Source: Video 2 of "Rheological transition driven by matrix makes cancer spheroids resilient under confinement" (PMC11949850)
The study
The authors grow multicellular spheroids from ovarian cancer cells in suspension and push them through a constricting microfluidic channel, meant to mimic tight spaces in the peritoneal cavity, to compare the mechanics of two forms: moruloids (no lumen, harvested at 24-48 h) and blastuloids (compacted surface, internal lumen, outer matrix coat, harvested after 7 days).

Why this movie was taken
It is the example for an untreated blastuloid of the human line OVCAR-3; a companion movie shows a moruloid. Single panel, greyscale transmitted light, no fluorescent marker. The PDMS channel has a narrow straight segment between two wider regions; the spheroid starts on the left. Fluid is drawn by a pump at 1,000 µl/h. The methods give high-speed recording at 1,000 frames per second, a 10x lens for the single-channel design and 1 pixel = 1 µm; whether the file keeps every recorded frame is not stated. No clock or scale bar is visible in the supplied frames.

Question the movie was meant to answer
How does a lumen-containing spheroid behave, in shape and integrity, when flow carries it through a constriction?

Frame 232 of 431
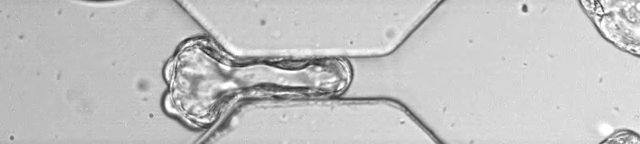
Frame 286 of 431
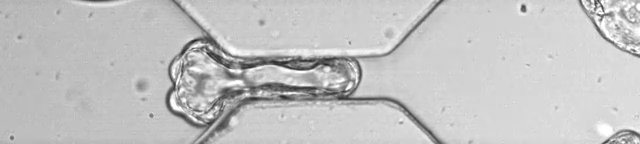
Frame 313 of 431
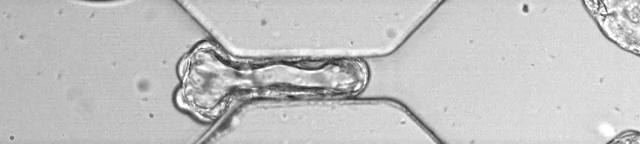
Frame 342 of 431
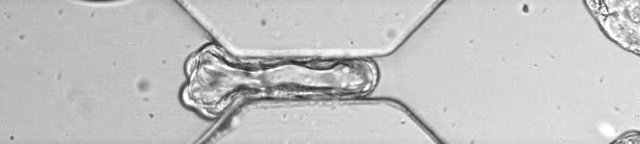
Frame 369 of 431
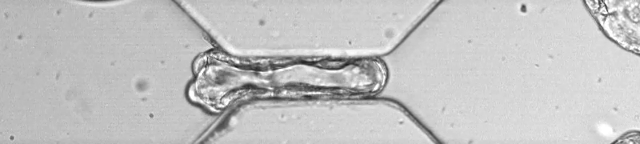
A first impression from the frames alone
The lumen appears to split into a clear front chamber and a packed rear chamber, and the waist then travels with the wall. By about frame 286 a dark waist separates a pale front chamber from a clump-filled rear one. It then moves with the nose instead of staying at the funnel mouth, and is still present when the front widens at the end. A constriction that is imposed at the entrance but persists as a material feature implies that the fold locks, by friction, adhesion or trapped wall. If it seals, front fluid would be trapped as an incompressible cushion, and the blastuloid would pass as two mechanically separate compartments. Whether the chambers connect outside the focal plane cannot be seen.

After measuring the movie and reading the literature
Squeezed hollow tumour ball carries a dark waist
In one hollow ball of ovarian cancer cells squeezed into a narrow channel, a dark waist forms across the cavity at the entrance and then travels with the tissue, but whether it closes the cavity into two compartments is untested.

What could not be tested comes first. Sealing needs a luminal dye or depth imaging, and locking needs the waist after it leaves the throat. The movie ends with the waist about 25 px before the exit. Everything below is 1 spheroid in 1 passage.

A hollow ovarian cancer spheroid is drawn into a straight throat. The first reader saw its cavity divide, with the dividing waist travelling with the tissue, and proposed a fold that locks and perhaps seals.

The travelling band is real. It moves from x=215 at frame 60 to x=360 at frame 431 and keeps 115-118 px from the nose in frames 100-396, while a wall speck stays within 2 px. Its contrast rises from 0.10 to 0.245 by frame 342 and then slips to about 0.20-0.22. It is not an edge effect of the mouth.

Beside it, two bright bulges in the lumen approach each other from 33 px to 9 px as this level of tissue enters. I infer that they are wall cells or folds pressed together and that they make the band. Some readings fit less well: the grey between them lightens after frame 250, the lower one dims, and other lumen patches are as dark as the band or darker (0.33 contrast 45 px behind).

Persistence does not imply locking. In a channel of constant width, a pattern made at entry should simply be carried. Interior patches do move nearly together, though with a spread of up to 0.9 px per 8 frames, and the method cannot see clear fluid.

Sealing is not shown. The band is lighter than wall, and the outline just behind it is 17-18 px wide, like an older front notch of 18-20 px; the narrowest readable place, 13-15 px, lies 30 px further back. At exit the front area grows by roughly a third and the rear shortens. Forward fluid movement would fit, but so would flattening in depth, and part of the rear value may be a threshold step.

No other opened movie can repeat it: neither of the two other blastuloid movies has a readable lumen. Fig 1Ciii shows a nearly closed lumen middle and Fig S1 a neck, possibly sharing one spheroid, without comment in the passages that I read. Fig S2, from this experiment, was not opened and no calls remain.

The nearest known case that I opened is the mouse blastocyst with two blastocoels at a hatching hole. What is left as new is a waist that travels with the tissue, in one spheroid. I rate it as an expected result of squeezing a hollow shell, with separate compartments unproven.

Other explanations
(1) Sealed or locked fold, two mechanically separate compartments (about 0.1). For: the band persists and moves with the wall; Fig 1Ciii shows a nearly closed lumen. Against: persistence is expected without a lock; the band is lighter than wall; front area grows by roughly a third at exit while the rear shortens, which fits forward fluid transfer. Flattening in depth would look the same, so this is weak.
(2) Cells or debris lying in the lumen, seen in projection, without wall apposition (about 0.2). For: other equally dark patches exist in the lumen (0.33 contrast 45 px behind); clumps are there from the start. Against: the lobes converge as the walls do.
(3) Band fixed at the funnel mouth or an optical edge effect: excluded; it moves 145 px while a wall speck stays within 2 px.
(4) Focus or compression artefact (under 0.05): match score above 0.9 throughout.

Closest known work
Nearest opened paper: PMC5383253 (passages), mouse blastocysts in '8-shaped' hatching have 2 blastocoels divided by the zona opening. Same: a hollow epithelium necked by a tight opening. Different: there the division is defined by the opening; here the band leaves the mouth and travels with the tissue. That travel, in 1 spheroid, is all that is left as new. PMC11949850 (source, opened): pictures a necked lumen (Fig 1Ciii, S1); no description found. PMC12590526 (opened by passages): same cell line, reversible lumen collapse and fluid flux, without constriction. Seen only as search openings: PMC8358442 (temporally dynamic lumen), PMC8460836 (MDCK lumens with inward-bowed faces), PMC10045894 (spheroid aspiration chip).

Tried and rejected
Threshold gap at the band itself failed because the band is not as dark as wall; kymograph and lobes used instead. Exit silhouette in a check included channel wall; reduced in a check, but rear silhouettes stayed contaminated and are not used. Second static speck (524,29) matched poorly (0.36-0.55) and is not relied on. My first report said that patches behind the waist move faster late on; only the patch 30 px behind does (4.6 against 3.9 px per frame at 429-430), the one 15 px behind does not (3.6), so I withdraw it as evidence. No volume balance could be closed: projected area is not conserved and depth is unknown. The first report's remark on how long blastocyst hatching takes is dropped: not checked.

